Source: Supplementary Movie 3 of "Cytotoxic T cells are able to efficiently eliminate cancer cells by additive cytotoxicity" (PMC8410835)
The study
The authors co-culture antigen-specific mouse cytotoxic T lymphocytes (OT1 CTL, which recognise an ovalbumin peptide) with tumour cells displaying that peptide, film the contacts live, and use fluorescent reporters in the tumour cells to ask what individual contacts do to them.

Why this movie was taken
It follows the state of the target cell nucleus. Targets are B16F10/OVA mouse melanoma cells, cultured under a 3D collagen gel containing pre-activated CTL. They express H2B-mCherry (red, chromatin) and NLS-GFP (green, a GFP carrying a nuclear localisation signal; its distribution between nucleus and cytosol reports nuclear envelope integrity). Red and green overlap looks yellow to orange. CTL are unlabelled and seen only in the grey brightfield channel; a label marks one in the first frame. Circles are the authors' annotations. Single-panel confocal time-lapse; methods give 2 min intervals for this reporter. Printed clock (hours:min) runs from 00:00 to 16:09 h; it is unsure whether the file is one continuous sequence. Field about 180 x 180 µm; scale bar 50 µm.

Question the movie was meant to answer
Does NLS-GFP distribution in target cells change around CTL contacts, when and for how long, and what becomes of the cells?

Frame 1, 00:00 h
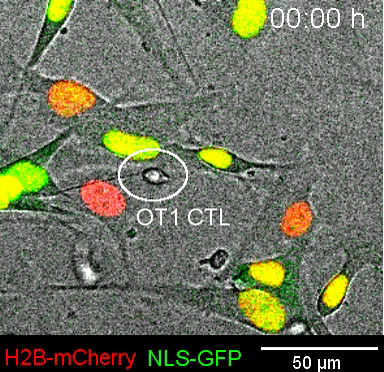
The B16F10/OVA melanoma cells are spread, adherent targets that present ovalbumin peptide on MHC class I, and OT1 CTL crawl among them searching for it. From other work, T-cell receptor recognition makes a CTL form a synapse and release perforin, whose pores admit calcium and granzymes; the target may die or repair itself. The nuclear reporters probe what such a hit does inside. Importins keep NLS-GFP concentrated in the nucleus, whereas H2B-mCherry is bound to chromatin. If the envelope ruptures, NLS-GFP should spill into the cytosol while H2B stays put, and resealing should let import restore it. Mitosis also disperses NLS-GFP, so chromatin shape matters.

At the start, most targets have intact, compartmentalised nuclei: NLS-GFP overlaps smooth, oval chromatin, with no condensed or fragmented nuclei. Reporter ratios vary, and the nucleus dominated by H2B-mCherry has no obvious cytosolic GFP, so it probably expresses little NLS-GFP. Weak cytosolic GFP surrounds the paired nuclei at lower right and those at the left edge; high expression or an earlier leak could explain this, so it is a baseline to follow. The labelled CTL lies between two target nuclei, and a second small cell with a tail-like extension, probably another CTL, sits beside the paired nuclei. Whether either has engaged a target cannot be told yet.

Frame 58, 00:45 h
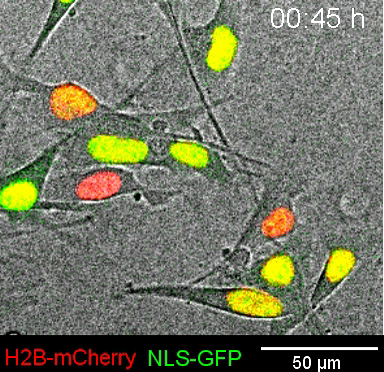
The CTL have moved from searching to close contact, but no new nuclear leak follows. The labelled CTL rounds up between the targets by 00:09, reaches the edge of the neighbouring melanoma cell by about 00:27, then becomes lobed and lies between the two NLS-GFP-bright nuclei, probably squeezing against or over these cells. The CTL beside the paired nuclei loses its tail, stays rounded for about half an hour, and has an irregular, flatter outline by 00:45. Such arrest and spreading fits antigen recognition, but without a calcium or perforin reporter, synapse formation and a lytic hit remain guesses.

The contacted nuclei keep NLS-GFP over smooth, uncondensed chromatin, so any hit so far has not visibly opened the envelope. Around the paired nuclei, the initial cytosolic GFP fades, mostly by 00:17. Re-import after an earlier leak could explain this, as could spreading that thins the cytoplasm. The left-edge cell keeps its haze, favouring high expression there.

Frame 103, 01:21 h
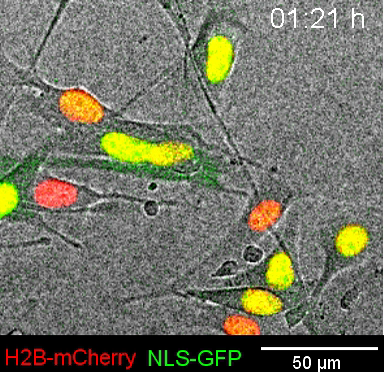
The right-hand cell of the central pair has suffered an abrupt loss of nuclear compartmentalisation, the first in this movie. At 00:55 its nucleus is briefly creased across the middle, and a CTL sits at its lower margin from 00:57. NLS-GFP starts to escape at 00:59 and by 01:01 fills the cell out into its long process, while H2B-mCherry stays in one unfragmented nucleus. That argues against mitosis, and the speed favours envelope rupture over slowly failing import. The adjoining nucleus keeps its NLS-GFP, so the event is confined to one cell.

The crease and the CTL immediately before the leak make squeezing by the CTL a plausible trigger. A perforin hit, perhaps acting through calcium-driven contraction, fits equally well, and neither is reported here.

By 01:21 cytosolic GFP has dimmed and the nucleus has largely regained it, suggesting resealing and re-import within about 20 minutes. The cell stays spread, so it has survived so far. CTL also gather around the lower-right targets, without a comparable leak.

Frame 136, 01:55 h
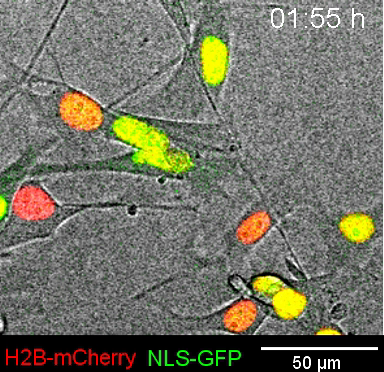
The leaking central cell continues to recover its compartments: cytosolic NLS-GFP fades further, mainly by about 01:43, and its nucleus holds the reporter again, consistent with resealing and import. A faint residue remains, so recovery is incomplete. From about 01:43 a GFP-rich bulge grows beneath the adjoining nuclei, and by 01:55 their outline is irregular. This could be a nuclear hernia poor in chromatin, or simply the overlapping nuclei shifting. A CTL lingers at this pair's upper edge from 01:27 to 01:49.

The lower-right targets now respond mechanically. The lower cell loses its long process first; after a CTL pushes between the two cells by 01:49, the upper one abruptly contracts around a flattened nucleus, which comes to abut its neighbour. Calcium-driven actomyosin contraction after a hit, early death or CTL pushing could each explain this. Chromatin is not fragmented, and no clear leak is visible, though the collapsed cytoplasm could hide a small one.

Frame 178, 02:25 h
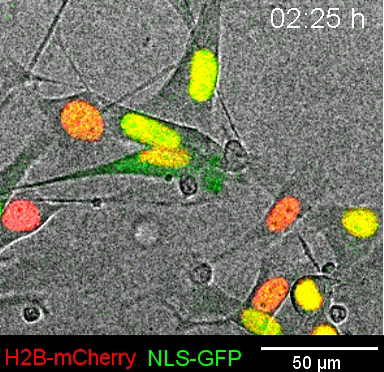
The central cell that was recovering has lost nuclear compartmentalisation again. At 01:57 its NLS-GFP floods the cytosol on both sides of the nucleus, while H2B-mCherry stays in one smooth oval, which again points to envelope rupture rather than mitosis. The GFP-rich bulge vanishes as the leak begins, strengthening the case that it was a chromatin-poor hernia, perhaps at an envelope site weakened by the first rupture. A CTL lies against the opposite end of this nucleus in the same frame and then stays around the pair's tip, so a renewed hit or squeezing is plausible but not shown. At 02:25 the nucleus is still GFP-poor and the cytosol bright, so recovery is slower than before, although the cell remains spread.

Among the lower-right targets, the cell with the flattened nucleus slides across its neighbour and its nucleus broadens, so its earlier contraction was probably not early death. The other contracted cell has rounded up with a compact nucleus that retains NLS-GFP; retraction, injury or approaching mitosis could explain this.

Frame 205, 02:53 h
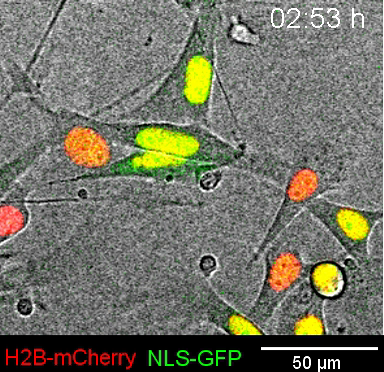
The central melanoma cell is restoring its nuclear compartment after the second leak. NLS-GFP returns to its smooth H2B-mCherry nucleus, most clearly between 02:35 and 02:39, while cytosolic signal shrinks back and dims without clearing. Resealing followed by importin-driven uptake fits this, about 40 minutes after the rupture. A CTL lies over or under the GFP-filled cytoplasm from 02:31 to 02:39, then stays at the cell's edge, so contact alone does not cause a fresh visible leak.

The compact lower-right target takes a different course. A CTL closes against it by 02:39, and from 02:41 the target is a sharply refractile sphere that persists. H2B-mCherry and NLS-GFP still overlap, with no mitotic plate or dispersal of GFP, so mitosis is less likely. The timing fits rounding and loss of adhesion after a hit, which could be sublethal and reversible or an early step towards death; the chromatin is neither condensed nor fragmented, so death is not shown. Its neighbours extend processes and keep intact nuclei, so the response is confined to that cell.

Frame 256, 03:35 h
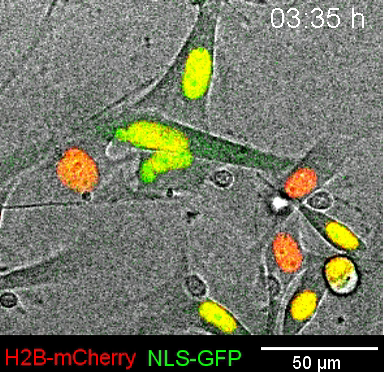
The upper cell of the central pair now loses nuclear compartmentalisation, having kept it through its neighbour's two leaks. Between 03:09 and 03:19 its NLS-GFP floods the spindle-shaped cytosol and the nucleus turns GFP-poor, while H2B-mCherry stays in a smooth oval, again favouring rupture over mitosis. A small GFP-rich bulge, probably a chromatin-poor hernia, sits at the nuclear tip by 03:09, is less evident during the leak and is prominent again by 03:35. Nuclear GFP has largely recovered by then, so resealing and re-import seem under way, although the cytosol remains bright. CTL lie near this cell's process before and during the leak, but the trigger is not shown.

The previously leaking lower cell has cleared most of its cytosolic GFP by 03:19, yet its nucleus grows a GFP-rich bulge, suggesting lasting envelope or lamina weakness.

The refractile lower-right target stays rounded, with mottled but unfragmented chromatin and retained NLS-GFP, so its death remains unproven.

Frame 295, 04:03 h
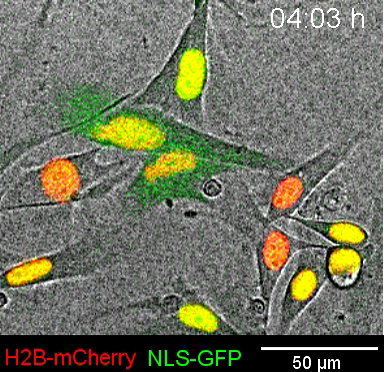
The two central melanoma cells rupture their nuclear envelopes again, one after the other, and in both the GFP-rich bulge disappears as the cytosol fills. In the lower cell's third visible leak the bulge dims first, at 03:41, while the nucleus behind it is still bright. By 03:43 NLS-GFP fills the cytosol around a GFP-poor but compact H2B-mCherry nucleus, which has regained only part of it by 04:03. The upper cell first clears some cytosolic GFP while its bulge rounds up, then leaks for a second time between 04:01 and 04:03, with a GFP cloud spreading beyond the bulged tip. This strengthens the hernia reading: chromatin-poor blebs probably burst where lamina support is weak. In mouse fibroblasts filmed with NLS-GFP, nuclear blebs likewise tend to form first and then rupture repeatedly (PMC13761373).

A CTL lies close to the lower cell from the start and abuts its edge during the leak, so a hit is plausible. No CTL clearly engages the upper cell's bulged end, so spontaneous re-rupture remains possible. Both cells stay spread, with unfragmented chromatin.

The refractile lower-right target stays rounded without clear fragmentation.

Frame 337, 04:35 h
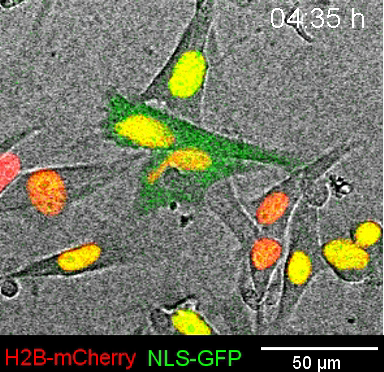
The lower central cell ruptures again before finishing its last recovery, this time as a CTL presses onto its nucleus. Until 04:15 NLS-GFP is returning to the nucleus and the cytosol is dimming. The CTL waits at the cell's edge, moves inward by about 04:15 and reaches the nuclear flank at 04:17. Within four minutes the tip of the nucleus and then its body lose GFP while the cytosol brightens, a fourth visible leak. From 04:21 the nucleus bends around a rounded, GFP-poor area, probably the CTL lying above, below or even inside the target, and it is drawn into a thin tail by 04:35. Here contact, nuclear deformation and rupture coincide, so squeezing is a strong candidate; a simultaneous perforin hit cannot be excluded. Nuclear NLS-GFP is only starting to return by 04:35.

The upper cell's second leak bottoms out around 04:07 to 04:15, then NLS-GFP returns to the smooth nucleus by 04:35, again consistent with resealing and import. Its cytosol stays bright, perhaps partly because its broad end retracts and concentrates the remaining reporter.

The refractile lower-right target flattens and its nucleus broadens, while keeping NLS-GFP, so its rounding was reversible and not apoptosis. Its neighbour now retracts its process and becomes compact without a visible leak.

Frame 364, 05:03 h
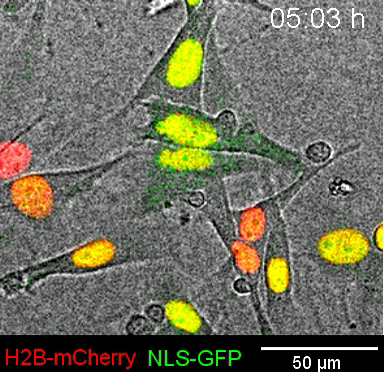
The lower central melanoma cell gets its nuclear shape and compartment back, showing that even severe indentation is reversible. The rounded body presumed to be a CTL stays against the nucleus until about 04:47, and at 04:49 the chromatin is pinched into two lobes. By 04:53 that body is gone and the nucleus is one oval again, as expected if an elastic nucleus were released from a load. A CTL appears at the cell's edge then, possibly the same one leaving, although others are nearby. The pinching triggers no fresh leak. NLS-GFP instead refills the nucleus, leaving a weak cytosolic residue. Counted from the leak at 04:17 to 04:21, recovery takes about 30 to 40 minutes, even though the CTL is still on the nucleus for most of that time.

The upper cell also clears cytosolic GFP as its broad end retracts. A CTL touches its edge by 04:57 without a fresh leak by 05:03. The formerly refractile lower-right target stays flattened with an intact nucleus, supporting survival, while its compact neighbour is leaving the field.

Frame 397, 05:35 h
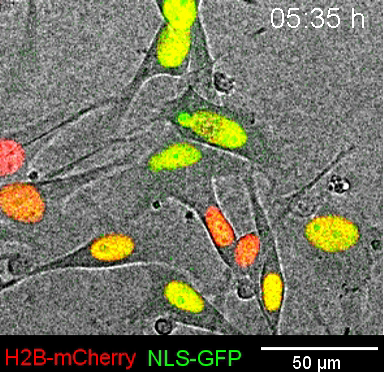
The two central melanoma cells finish restoring their compartments: cytosolic NLS-GFP fades to a faint residue in both, with no new leak, so import and retention hold for now. The upper cell's repair looks structurally incomplete. A GFP-rich, H2B-poor bulge reappears at the nuclear tip by 05:19 and is distinct by 05:35. It is probably a hernia re-forming at the weak end that bulged before the earlier ruptures.

CTL contacts continue without visible rupture. One contacts the tip of the upper cell's process around 05:07, and a small rounded body, perhaps another CTL, overlies that nucleus at 05:13 to 05:19.

The two H2B-rich nuclei below provide a mechanical comparison. The lower one is pinched into two lobes at 05:13 to 05:19 as it slides past its neighbour, then becomes a smooth oval by 05:23. Crowding probably squeezed it, although a CTL abuts this pair's lower end. No GFP escape is visible, but their weak NLS-GFP could hide a small leak. Severe deformation therefore need not cause an obvious rupture.

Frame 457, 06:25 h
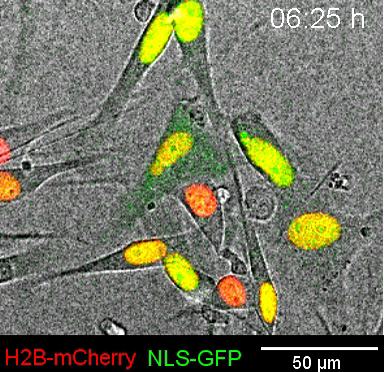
The lower central melanoma cell ruptures its nuclear envelope for a fifth visible time, ending its roughly one-hour retention. A narrow protrusion forms at one end of its nucleus by 05:45. Between 05:59 and 06:01 NLS-GFP floods the cytosol, while H2B-mCherry stays compact and extends into the protrusion. Unlike the earlier chromatin-poor bulge, this one holds chromatin and persists through the leak, so it probably marks a deformed, weakened lamina; whether the envelope opens there cannot be seen in so fast an event. By 06:25 the nucleus has regained some NLS-GFP and the cytosol has dimmed, so resealing and import are probably under way.

CTL are nearby before the leak, but one is clear at this cell's upper tip only from about 06:05, so a fresh hit is unproven and spontaneous re-rupture possible. The circle marks the leak, not its cause.

The upper cell pulls away from its neighbour and keeps its small GFP-rich bulge without leaking. The lower H2B-rich nucleus is notched by an adjacent CTL at 06:01, then rounds up without obvious rupture.

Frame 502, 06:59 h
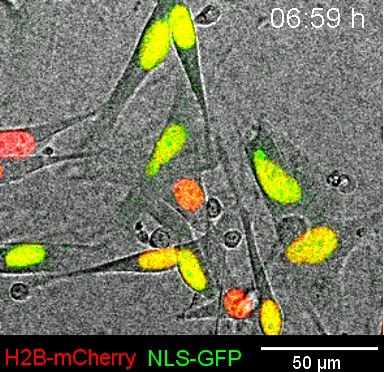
The upper central melanoma cell ruptures its nuclear envelope for a third visible time, after about two hours of retention with a persistent bulge. Between 06:27 and 06:29 its NLS-GFP enters the cytosol and soon fills both ends of the cell, and the bulge becomes less distinct, while H2B-mCherry keeps its smooth oval, again arguing against mitosis. Nuclear GFP recovers by 06:53 to 06:59 and a GFP-rich bulge stands out at the same tip, so the envelope probably reseals without repairing the weak site. A rounded body, possibly a CTL, lies near the cell's opposite end at the leak, so a hit there or spontaneous re-rupture could explain it.

That body then abuts the neighbouring nucleus, which becomes less regular without an evident leak. The lower central cell refills its nucleus within about an hour of its fifth rupture, yet keeps its chromatin-containing protrusion.

By 06:59 the lower H2B-rich nucleus is abruptly notched beside a refractile body; CTL pressure or early injury could explain this.

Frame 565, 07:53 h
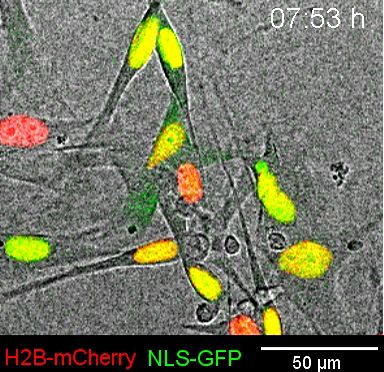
The lower central melanoma cell ruptures its nuclear envelope for a sixth visible time, about an hour and a half after the fifth. Between 07:29 and 07:31 its NLS-GFP floods the spread cytosol, while H2B-mCherry stays compact and keeps the pointed protrusion. By 07:53 the cytosol has dimmed and the nucleus has regained some reporter, so resealing and import are probably under way. A rounded CTL lies near the cell's lower margin beforehand, but engagement is unclear; a hit or spontaneous failure of a weakened envelope both fit.

The upper cell holds its NLS-GFP, yet its GFP-rich bulge becomes rounder and more prominent, suggesting a hernia swelling at the same weak tip.

A rounded body, probably a CTL, dents the broad neighbouring nucleus at 07:11; the nucleus is a smooth oval by 07:31, without a visible leak. The H2B-rich nucleus at the bottom also loses its sharp notch and stays unfragmented as the refractile body shifts, favouring pressure over early injury.

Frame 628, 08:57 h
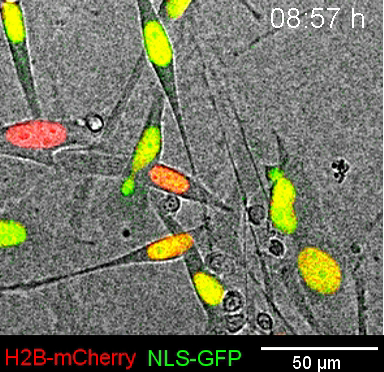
The lower central melanoma cell largely completes recovery from its sixth rupture, but its envelope herniates again. Cytosolic NLS-GFP fades, most clearly after 08:25, while the nucleus refills, as expected from resealing and import. By 08:25 a GFP-rich, H2B-poor bleb appears at the tip of the chromatin-containing protrusion, then rounds up on a thin neck by 08:57. Its retained reporter implies a sealed membrane, probably ballooning through a lamina gap under nuclear pressure, so the protrusion's tip may well be the weak, rupture-prone site.

The upper cell keeps nuclear NLS-GFP and its own hernia, even with a rounded body, probably a CTL, beside that tip at 08:25 to 08:35. By 08:57 its nucleus is bent and the bulge irregular, with a CTL near the concave flank, but no clear new leak is visible.

Below, a rounded CTL dents a compact target's nucleus at 08:35; its shape recovers by 08:45 without evident leakage, again showing that indentation alone need not rupture the envelope.

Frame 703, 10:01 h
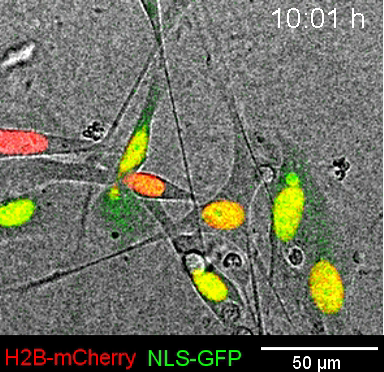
The lower central melanoma cell ruptures its nuclear envelope for a seventh visible time, and the hernia shows where it fails. Its NLS-GFP bleb persists at 09:09. At 09:11 the bleb loses its reporter while the nucleus behind it is still bright, and a GFP cloud appears around it; by 09:15 the nucleus has dimmed too and a small H2B-mCherry knob is left on the protrusion. This order is what bursting of the bleb predicts. The nucleus then refills while the cytosol stays bright at 10:01, so import has resumed but recovery is incomplete. No CTL clearly touches that end beforehand, which favours failure of a weak site, although an unseen hit remains possible.

The upper cell also leaks, more weakly and twice: faint cytosolic GFP appears from about 09:03 as its bent nucleus straightens, with a CTL at its flank, then fades. A stronger haze appears at 09:43 to 09:45 with a CTL beside the bulge, although the bulge itself stays GFP-rich.

Other targets keep nuclear NLS-GFP despite refractile, probable CTL pressing on them. The round, reporter-free cell beside the H2B-rich nucleus breaks into a cluster by about 09:07, probably a dying CTL.

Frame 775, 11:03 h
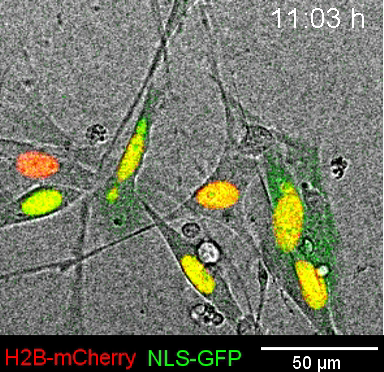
Both central melanoma cells lose nuclear compartmentalisation again, each in a different setting. The lower one, now narrow and spindle-shaped, leaks for an eighth visible time from about 10:05, before finishing its last recovery: NLS-GFP brightens in the cytosol and the nucleus becomes GFP-poor, while H2B-mCherry stays compact. A neighbouring target's nucleus is then pressing on the chromatin-containing protrusion and crosses it between about 10:11 and 10:31, so squeezing of the weak neck by another tumour cell probably contributed. That crossing nucleus is itself constricted, then recovers its oval without visible leakage. The leaking nucleus refills from about 10:25 onward and keeps its knob.

The upper cell's rupture, its fourth clear one, is much stronger than its earlier hazes. Between 10:35 and 10:39 NLS-GFP floods the cytosol and the round bulge loses its bright reporter, consistent with the hernia bursting. A probable CTL sits beside that tip beforehand and a rounded body lies over the leaking cytoplasm by 10:43, making a hit plausible but unproven. Nuclear GFP recovers only partly by 11:03, yet both cells remain spread and unfragmented.

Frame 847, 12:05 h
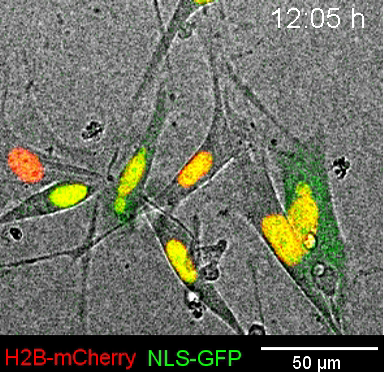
The upper central melanoma cell, the one with the persistent round bulge, ruptures its nuclear envelope for a fifth clear time, after nearly completing its last repair. Until 11:47 its cytosolic NLS-GFP fades while the nucleus refills and its terminal bulge becomes round and GFP-rich. Between 11:47 and 11:51 the cytosol turns bright, and nucleus and bulge lose GFP together, while H2B-mCherry stays compact. This again fits bursting at a weak, refilled hernia. A narrow, probable CTL lies beside that tip at 11:39, but a neighbouring nucleus is also pressing against the opposite end, so hit, squeezing and spontaneous failure all remain possible. By 12:05 nuclear GFP has recovered only in part.

The lower, spindle-shaped cell meanwhile finishes its own repair: its cytosol clears, and its nucleus and chromatin-containing knob hold NLS-GFP. A small GFP-rich bulge at the other nuclear tip fades by 11:51 without flooding the cytosol, so it was probably reabsorbed or leaked very little. From 11:35 to 11:51 a refractile, probable CTL presses beside the knob and moves away again, with no clear rupture.

Other contacted targets keep nuclear NLS-GFP, so contact alone still does not predict rupture.

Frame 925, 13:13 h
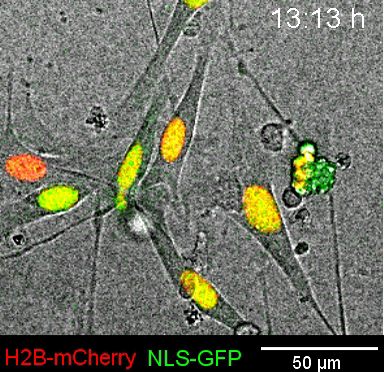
The upper central melanoma cell, which has come through five clear ruptures and two weaker leaks, now dies. Until about 12:39 it still seems to be repairing: NLS-GFP refills its nucleus and round bulge, although the cytosol stays bright. At 12:41 to 12:45 the cell narrows, with a rounded, probable CTL wedged against the nuclear flank. By 12:47 it has collapsed into a blebbing mass on thin retraction fibres, and its chromatin then condenses and breaks into dense clumps while NLS-GFP remains in the blebs. Fragmented chromatin with no reversal by 13:13 fits the authors' apoptosis label, unlike the earlier reversible leaks and rounding.

A final granzyme-delivering hit could trigger such a fast switch, probably in a cell already burdened by incompletely repaired damage, but neither the hit nor accumulation is measured here. Its CTL-contacted neighbour keeps an intact nucleus.

The lower, spindle-shaped cell, which has leaked more often, survives. From about 13:07 its knob dims slightly and a faint cytosolic haze appears, suggesting a small new leak.

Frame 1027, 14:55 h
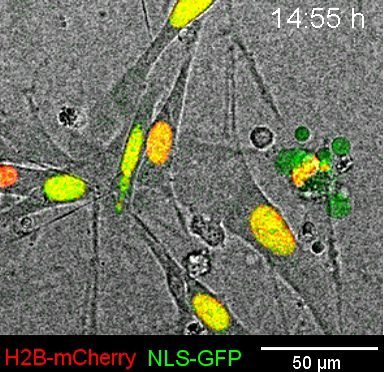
The surviving spindle-shaped melanoma cell ruptures its nuclear envelope again and repairs it, while its dead companion moves into late disintegration. At 13:25 the survivor's nuclear knob loses its NLS-GFP while the main nucleus is still bright; by 13:27 the cytosol has filled at both ends and the nucleus is dimming, while H2B-mCherry stays in the nucleus and knob. The order again points to rupture at the knob. Nuclear GFP is partly back by 13:47 and largely restored by 14:05. The knob is then drawn out into a thin, beaded tail containing some chromatin, probably by squeezing or pulling at the weak tip. A refractile, out-of-focus body lies there until about 13:53; it could be a CTL, but a hit is unproven.

The apoptotic cell stays compact until 13:47, then releases large, smooth, NLS-GFP-filled blebs around clumped chromatin. Their swelling may mark progression to secondary necrosis, although retained GFP suggests that bleb membranes are not yet widely open.

The lowest target's CTL-dented nucleus is a smooth oval by 14:05 without a visible leak. Above it, a cell that becomes a granular cluster by 13:29 is probably a dying CTL.

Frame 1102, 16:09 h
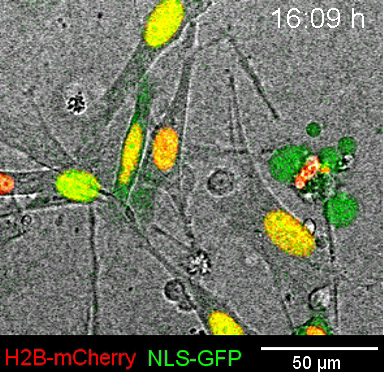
The spindle-shaped survivor ends the movie still cycling between nuclear rupture and repair. Its beaded tail shortens into a GFP-rich knob by 15:21, consistent with elastic recoil once a load is released. Between 15:21 and 15:33 NLS-GFP spills into the cytosol at both ends; it dims by 15:57 as the knob refills, then floods out again more strongly by 16:09. H2B-mCherry stays compact throughout. No CTL is clearly engaged at the weak tip, while a neighbouring target's nucleus draws close to it, so spontaneous bursting or crowding probably suffices, although an unseen hit remains possible.

In the apoptotic cell, NLS-GFP drains from the clumped chromatin, mainly between 15:21 and 15:33, while its blebs swell. This fits loss of any remaining nuclear retention; the bleb membranes still hold GFP, so full lysis is not shown.

CTL-contacted targets below keep intact nuclei. A compact target entering at the bottom edge has cytosolic GFP and a CTL beside it, but its history and fate are unseen.

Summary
OT1 CTL contact ovalbumin-presenting melanoma cells, whose NLS-GFP stays nuclear only while the envelope is sealed and import works. Two central targets repeatedly leaked NLS-GFP around compact H2B-mCherry, then refilled their nuclei, as expected from rupture, resealing and import. The first leaker, later spindle-shaped, leaked clearly at 00:59, 01:57, 03:41, 04:17–04:21, 06:01, 07:31, 09:11, 10:05, 13:25 and 16:03–16:05, with weaker hazes near 13:07 and 15:27. It was alive and leaking when the movie ended. Its companion, with a persistent round nuclear bulge, leaked clearly at 03:15, 04:03, 06:29, 10:37 and 11:49, and weakly near 09:03 and 09:43. It then collapsed by 12:47 and its chromatin fragmented. Both developed nuclear hernias that emptied during several leaks and refilled. Most other targets kept nuclear NLS-GFP.

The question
The movie answers it partly. It clearly shows transient NLS-GFP redistribution: entry into the cytosol takes about two to four minutes, and substantial nuclear recovery roughly 20 to 60 minutes, sometimes cut short by a new leak. Compact chromatin argues against mitosis. CTL were often nearby, and in two leaks of the first cell (00:59 and 04:17–04:21) a CTL was at the nucleus as it deformed and leaked. But many contacts caused no visible leak, and some leaks had no clearly engaged CTL, so causation is unproven without a perforin, calcium or antigen-free control. Fates differ: the cell with about five clear leaks dies within minutes at 12:45–12:47, with a CTL against its nucleus, while the cell with about ten survives. Leak number alone therefore does not predict death. Weak NLS-GFP in some targets could hide small leaks.

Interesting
Hernias re-form at the same nuclear tip and fail there: at 03:41, 09:11 and 13:25 the bulge empties while the nucleus behind it is still bright. Membranes probably reseal over a lasting lamina gap, making that site prone to spontaneous rupture; in fibroblasts, blebs are likewise persistent sites of repeated rupture (PMC13761373). I am fairly confident of the site, less of what opens it. Test it by imaging lamin B1, lamin A/C and a rupture marker such as cGAS or BAF, with and without CTL removal after the first leak.

Pressure has mixed effects. At 04:17–04:21 a CTL reaching a recently ruptured nucleus coincides with a new leak, and at 10:05 a neighbouring nucleus presses on a weak neck as it leaks. Yet the same nucleus is pinched at 04:49 without leaking, and other targets' nuclei are dented or pinched (05:13–05:19) and recover. Prior lamina damage or a perforin hit may decide the outcome. Confidence is moderate. Test it with perforin-deficient CTL, calcium reporters and calibrated compression.

Small reporter-free cells turn into granular clusters (near 09:07 and 13:29). They are probably dying CTL, which could limit repeated hits. Confidence is low to moderate, since CTL are unlabelled. Test it with labelled CTL, a caspase reporter and antigen-negative targets.

